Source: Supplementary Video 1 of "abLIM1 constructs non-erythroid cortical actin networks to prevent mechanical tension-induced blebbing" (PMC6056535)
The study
The authors ask what abLIM1 does in the cell cortex, the thin actin-rich layer under the plasma membrane, of cultured human cells. They lower abLIM1 with siRNA and follow cell shape, spreading and migration.

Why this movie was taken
To compare the spreading of control and abLIM1-knockdown cells. hTERT-RPE1 cells were transfected with siRNA for 48 h, re-plated sparsely (about 10% confluency) and filmed on an inverted microscope at 37 °C. Left panel, labelled Ctrl-i: control siRNA. Right panel, labelled abL1-i1: siRNA against abLIM1. The image is greyscale transmitted light with a shaded-relief look (the exact contrast method is not stated); no fluorescent marker is shown, so grey levels do not report any protein. Frames are 6 min apart; the printed clock runs from 0 to 354 min, although the original recording lasted 10 h. A scale bar is drawn at lower right of the right panel; its length is not given in the available text.

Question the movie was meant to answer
Does lowering abLIM1 change how re-plated cells spread, and how their outline and surface behave over time?

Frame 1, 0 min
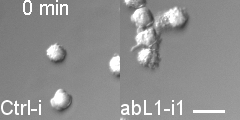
These are human retinal pigment epithelial cells just after re-plating, at the point where a suspended sphere must turn into a flat, attached cell. Normally integrins grip the substrate, Arp2/3-driven actin polymerisation pushes lamellipodia outward, and the cortex, an actin mesh bound to the membrane and tensed by myosin II, holds the surface together while spare membrane folds are drawn out. Where the mesh is weak or detaches, cytoplasmic pressure can inflate the membrane into blebs. By depleting abLIM1, an actin binder, the experiment asks how far this cortex depends on it during spreading.

The control cells have barely begun: they are still compact and tall, giving strong relief, with no flat margin. One has a finely rough surface, probably stored membrane folds or small blebs; another carries a few smooth, rounded lobes, so a bumpy surface at this stage is not specific to knockdown.

The knockdown cells sit mostly in a touching chain, with thin processes crossing between bodies. At least two already extend lower, granular, ragged-edged regions beside a thick cell body, either early protrusion or clustered blebs. One frame cannot separate these, and neighbour contact or unequal attachment time could also explain the head start.

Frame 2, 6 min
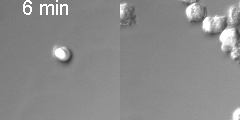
The cells are still at the earliest stage of attachment, probably held by few or weak adhesions. Their arrangement changes wholesale within 6 min: only one of three control cells is in view, and the knockdown chain is replaced by a differently arranged cluster. The control cell lies near an earlier one but cannot be securely matched to it. Such jumps are far too fast for crawling by RPE1 cells; loose cells probably drifted, or the field was repositioned, so this is not migration.

The control cell now in view is compact, tall and smooth, with at most a slight low rim, so spreading has not clearly begun. Most knockdown cells are also rounded, with bumpy surfaces; one has a smooth, bleb-like lobe and another a low, ragged apron. Surface roughness therefore recurs with knockdown, hinting at a less well restrained cortex, but the head start suggested earlier now looks weaker: it belongs to some cells, not the group.

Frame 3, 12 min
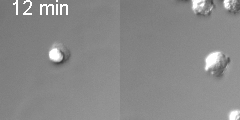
The control cell has probably gained a foothold and begun to spread. It stays in nearly the same place, so it can now be followed, and its low margin has widened into a smooth apron. Its faint relief fits a thin, actin-driven lamella on new integrin adhesions, although a broad, flattened bleb is not excluded. The apron lies on a different flank from the slight rim at 6 min, while the tall body has shifted the other way by about a third of its width. The body probably still rocks over a footprint that is only starting to grip, so the visible side need not be where contact is firmest.

The knockdown cells are regrouping again. The touching cluster has gone, while a cell at the edge of the field stays roughly put. This favours loosely held cells drifting over a repositioned field, at least for this interval. The cell now isolated has a thick body, a granular lower flank and small knobs along its edge. Neighbour contact is therefore not needed for this roughness, which suits local blebbing from a weak cortex, but ragged early protrusions or membrane folds could look similar.

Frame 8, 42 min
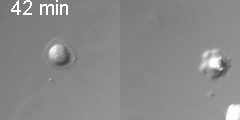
The control cell has switched from tentative contact to orderly spreading. Its low margin keeps changing sides up to 24 min, probably as the body rocks over its base, then nearly encircles the cell by 30 min and widens slowly, so that the footprint grows by about half between 12 and 42 min. The thin, continuous rim fits an actin-driven lamella on new adhesions. From 36 min the body looks broader with gentler relief, suggesting it is flattening, though a focus shift could contribute.

The knockdown cell, now staying in place, pushes out its surface locally instead. Knobs and lobes come and go around a thick body until, by 42 min, rounded lobes surround much of it. This remodelling favours blebbing over steady ragged lamellipodia: pressure probably inflates membrane where the depleted cortex holds it poorly. Its outline widens late but forms no smooth rim. In other cells a bleb swells for 10 to 30 s and is pulled back over 1 to 2 min (PMC4632591), so six-minute sampling misses most cycles, and each condition now rests largely on one cell.

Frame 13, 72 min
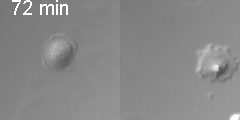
Both cells are now flattening, but in different ways. The control cell lowers its whole body into a broad, gentle dome that gradually fills the area already claimed by its thin rim. Its footprint grows by about a third from 42 min, so cytoplasm is probably following the advancing lamella as new adhesions hold it and a tensed cortex keeps the shape even.

The knockdown cell passes from lobed to sheet-like: most rounded lobes merge or subside between 42 and 48 min, and by 60 to 66 min a low apron surrounds a small, steep, rough peak. This corrects my emphasis on blebbing: lowered abLIM1 has not prevented lamella formation. This cell matches the control's area at 48 to 54 min and covers about a fifth more by 72 min. Its margin stays unstable, with knobs and notches shifting between frames and, by 72 min, a raised ridge along one side. Actin-driven ruffling or local retraction is now likelier there than large blebs, perhaps because the weakened cortex coordinates the edge poorly. Two cells cannot exclude ordinary variation.

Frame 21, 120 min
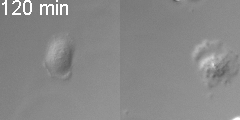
The control cell is turning from radial spreading to an elongated shape. From about 84 min its dome draws out along one axis and narrows across it, its length-to-width ratio rising from about 1.1 at 72 min to 1.5 by 102 min with little net gain in area. By 114 min its thin rim is clearest at the two ends; by 120 min it remains along one end and flank, while the opposite side is steep. Probably protrusion is being confined to the ends while contractile actomyosin holds the sides, an early step towards polarity, although no front has been settled.

The knockdown cell keeps spreading while it remakes its edge. Its area rises by about a quarter to 108 min, then levels off near 1.4 times the control's, although part of its margin now reaches the limit of the field. Its raised ridge repeatedly reforms or shifts, so ruffling persists: actin-driven sheets probably lift and fold back where adhesions fail to hold them. Long, continuous ridges at 78, 96 and 114 min weaken my suggestion of a poorly coordinated edge, but much of the margin is beaded at 84 to 90 min, so small blebs may form beside the ruffles. The small peak broadens into a coarse, lumpy body, perhaps from dorsal folds or small blebs. By 120 min one margin has withdrawn beside a persisting ruffled sheet, making the outline asymmetric without stable elongation.

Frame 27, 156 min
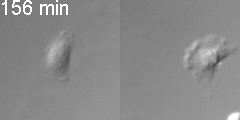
The knockdown cell is becoming front-rear polarised. From 126 to 144 min a long, arched ruffle keeps re-forming over the same broad margin, so actin assembly probably stays concentrated there, and this edge advances modestly. At 150 min the ruffle fades and the body looks smoother, a brief lull or partly a focus shift. By 156 min the opposite margin has pulled in within one 6-min step, leaving tapered processes that run to a steep, creased body. Myosin II contraction probably broke weaker adhesions while a few held. The asymmetry seen at 120 min is thus more than passing edge instability, although its persistence is untested.

The control cell narrows further and keeps one straight, steep flank. Small ruffles come and go at its two ends, supporting confined protrusion, but neither end wins and the cell barely moves. Its contractile sides and competing ends probably balance. Depleting abLIM1 therefore does not abolish polarity in this cell.

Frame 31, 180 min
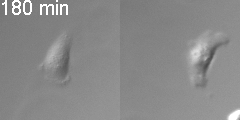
The knockdown cell does not keep the front it had established. By 162 min the tapered process at its rear has swollen into a ruffled protrusion, so actin assembly restarts where the cell had been retracting. That end then pulls back, and by 168 to 174 min the jagged rear tightens into one steep, smooth edge, probably an actomyosin bundle strung between remaining adhesions. The broad margin still holds at 174 min, lumpy but without its long ruffle. By 180 min it has withdrawn, leaving a tall, narrow body along the concave rear edge with flat protrusions at both ends. The persistence left untested at 156 min was therefore short; the weakened cortex may stabilise a front poorly, although newly spread cells often switch fronts.

The control cell changes more gradually, from oblong to wedge. One end tapers and loses its rim, while the other widens, ruffles and advances slightly; a small process persists on its flank. The balance between ends is tipping, but the cell has hardly moved.

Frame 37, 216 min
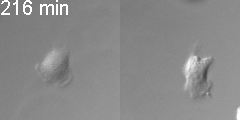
Both cells now resolve the contest between their ends by pulling one in. The control keeps its wedge shape until 210 min, then its tapered end withdraws within 6 min, leaving faint threads, probably retraction fibres still stuck to the substrate. Actomyosin tension has likely broken the rear adhesions. The cell body gathers into a rounded dome behind the wide end, which ruffles but hardly advances.

The knockdown cell first re-expands one end as a broad apron at 186 min, so actin assembly restarts there. By 204 min small round knobs crowd this end and much of the body; by 210 min most have gone. Sharper focus helps reveal the knobs, but 210 min is equally sharp, so their loss is real. This suggests a burst of blebbing from a poorly held cortex, reviving an explanation I had played down, though folded membrane is possible. By 216 min that end has collapsed to two horns and thin fibres, while the opposite end spreads forward, a further polarity switch.

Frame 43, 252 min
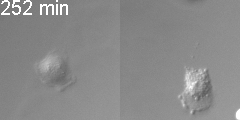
The knockdown cell now keeps one front and begins to migrate, while contraction repeatedly pulls in its rear. That end re-extends with a ruffled tip at 222 min, shortens by 234 min, partly re-extends, then collapses by 252 min to a blunt edge, leaving specks probably torn from old adhesions. Meanwhile, the opposite lamella advances overall. Holding one front for 36 min weakens my suggestion that the depleted cortex stabilises fronts poorly.

Knobs crowd the body and rear at 228 min, largely clear by 240 min, then return at 246 min, while the thin lamella stays mostly smooth. Both bursts precede rear withdrawal, as at 204 min, so myosin II tension probably raises pressure and blebs membrane where the cortex holds it weakly. Since the cell is still long when they appear, membrane folded by shrinkage is less likely.

The control stays domed and finely textured. Its rear threads dwindle and its front ruffles, but it barely moves, so less contraction could also explain its calmer surface.

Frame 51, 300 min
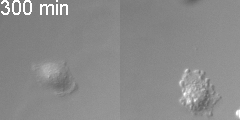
The knockdown cell loses the front it had been following, and its blebbing changes from brief bursts to a sustained state. Its rear shortens until 258 min and its front stalls with a knobbed edge. At 264 min the cell partly recovers: a wide, mostly smooth lamella is back at the front and the old rear puts out a short process, though the body stays knobbed. By 270 min that process is pulled in and knobs ring the whole cell, front edge included. The old rear re-extends again at 276 min and broadens into a low region by 300 min, while the former smooth lamella is replaced by a knobbed margin. Knobs now persist through this re-extension, so my link between bursts and rear withdrawal was too narrow. Myosin-driven pressure probably keeps finding poorly held membrane around the cell, competing with actin-driven protrusion for one stable front. Apoptotic blebbing could look similar, but continued attachment and re-spreading argue against it so far.

The control cell draws its dome out again, with a small rear process from 270 min and a ruffled front that creeps forward. Renewed elongation without widespread knobs suggests its cortex stays anchored under tension, though its softer focus could hide small blebs.

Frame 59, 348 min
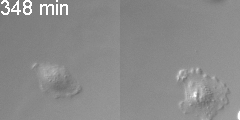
The knockdown cell breaks out of its blebbing state and spreads again, so my "sustained state" at 300 min was only a longer episode. Knobs still ring it at 306 min, but the switch comes within the next 6 min: by 312 min one flank has tightened into a steep, straight edge between two corners, and opposite it a sheet with a raised ridge opens across the former front-rear axis. The sheet widens and thins to 330 min, and by 348 min the visible area is about a third larger. Actin assembly and new adhesions probably outcompete blebbing on one flank while actomyosin tenses the other. This recovery further argues against apoptosis. Blebbing does not stop altogether: fine bumps remain on the body and a round knob swells at one corner at 324 min. At 348 min knobs return in number along the sheet's edge and cluster at that corner, while the body stays flatter. Blebs probably form there as the membrane loses support, though small ruffles could contribute.

The control cell stays elongated on one axis. Its front ruffles and creeps forward, and its body flattens somewhat. Even in sharper focus at 348 min it shows only fine texture and one small rear knob, strengthening the contrast in surface stability between these two cells.

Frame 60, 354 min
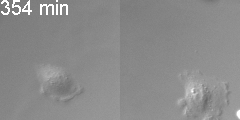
The knockdown cell clears most of its edge knobs within 6 min, so this bout was brief too. Cortical actin and myosin II probably re-form under the bulged membrane and pull it back. The corner cluster shrinks to faint remnants, and the sheet's margin beside it becomes indistinct, either flattened or partly withdrawn. The outer edge holds its position with a straighter, ruffle-like ridge. Small knobs persist on the body and a rounded lobe swells at the opposite process, so the surface has not settled. Slightly softer focus may hide some knobs, but not the whole cluster.

The control cell gathers its front into one long, continuous, arched ruffle that edges forward, while its rear knob disappears, withdrawn or blurred.

Over these 354 min, knockdown did not block spreading or polarity; this cell ends with about 1.5 times the control's area. The difference in this pair is stability: the knockdown cell repeatedly blebs and switches fronts, while the control, apart from one abrupt rear withdrawal at 216 min, changes shape gradually. That fits weaker cortical support, but one cell per condition cannot establish it.

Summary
Spreading balances actin-driven protrusion, adhesion and myosin II tension, while the cortex holds the membrane against cytoplasmic pressure. Single cells can be followed only after early drifting or repositioning.

The control cell first rocks over its base, forms a smooth rim around a tall body by 30 to 42 min, then flattens into a dome by 72 min. It elongates from about 84 min, withdraws its tapered end at 216 min, rounds up, then lengthens again and creeps forward behind a ruffle by 354 min.

The knockdown cell is lobed at 42 min but spreads as a low apron from 48 to 66 min and keeps gaining area until about 108 min. It polarises by 156 min, loses that front by 180 min, and migrates for a while until 252 min. Knobs, probably blebs, crowd its surface around 204 and 228 min and from 246 to 306 min, with the front lamella briefly smooth at 264 min. They largely clear from its rim by 312 min and return briefly at 348 min. Between bouts it extends sheets, so lowered abLIM1 leaves its protrusive machinery working. Weaker membrane support is the likely link, though neither cortex nor tension was measured.

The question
The movie answers partly. Lowering abLIM1 does not stop spreading: this cell matches the control's area at 48 to 54 min, covers about a fifth more at 72 min and about 1.4 times as much from 108 min, even with part of its margin at the limit of the field. It already covered about a quarter more at 12 to 18 min, so it may simply be a larger cell. The clear difference is in how the surface behaves. The control is smooth-rimmed at 42 min and finely textured at 252 and 354 min; the knockdown cell is lobed at 42 min, knobbed at 252 min and irregular at 354 min. Its outline also switches fronts more often. This fits a cortex that holds the membrane poorly. Two companion movies of the paper support the surface reading: a fluorescently labelled abLIM1-depleted cell shows hollow, round blebs that appear within 10 s and shrink over 1 to 2 min, and several more knockdown cells develop knobs while a migrating control stays smooth. However, this movie follows one cell per condition, both conditions had bumpy cells at 0 min, blebs are also common in other cells just after seeding (PMC4773234), attachment times may differ, and no rescue or second siRNA is shown, so cause and typical spreading rate remain open.

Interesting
First, blebbing comes in reversible bouts, some clearing within 6 to 12 min. A companion knockdown cell likewise clears and regains its knobs between frames. Contractility may fluctuate around a threshold that a weak cortex cannot withstand. I am fairly sure of the bouts, unsure of the cause; softer focus before about 204 min could have hidden earlier small blebs. Faster imaging of membrane, actin and a RhoA sensor, with myosin inhibition, would test it.

Second, knobs crowd the thick body and rear at 252 min, while the thin front lamella is mostly smooth, except along one side. An elongated knockdown cell in a companion movie shows the same split. abLIM1 may matter more for cortical than lamellar actin. Confidence is moderate to low, because the lamella here later became knobbed too. Localising abLIM1 and comparing both networks in many cells, with rescue, would test this.

Third, the knockdown cell repeatedly re-extends ends that were retracting, as at 162, 264 and 276 min. Uneven tension or blebbing may destabilise polarity. Confidence is low, since newly spread cells often switch fronts and the elongated companion knockdown cell keeps one leading sheet for more than an hour. Tracking many cells on narrow adhesive lines, with and without myosin inhibition, would show whether switching is more frequent.

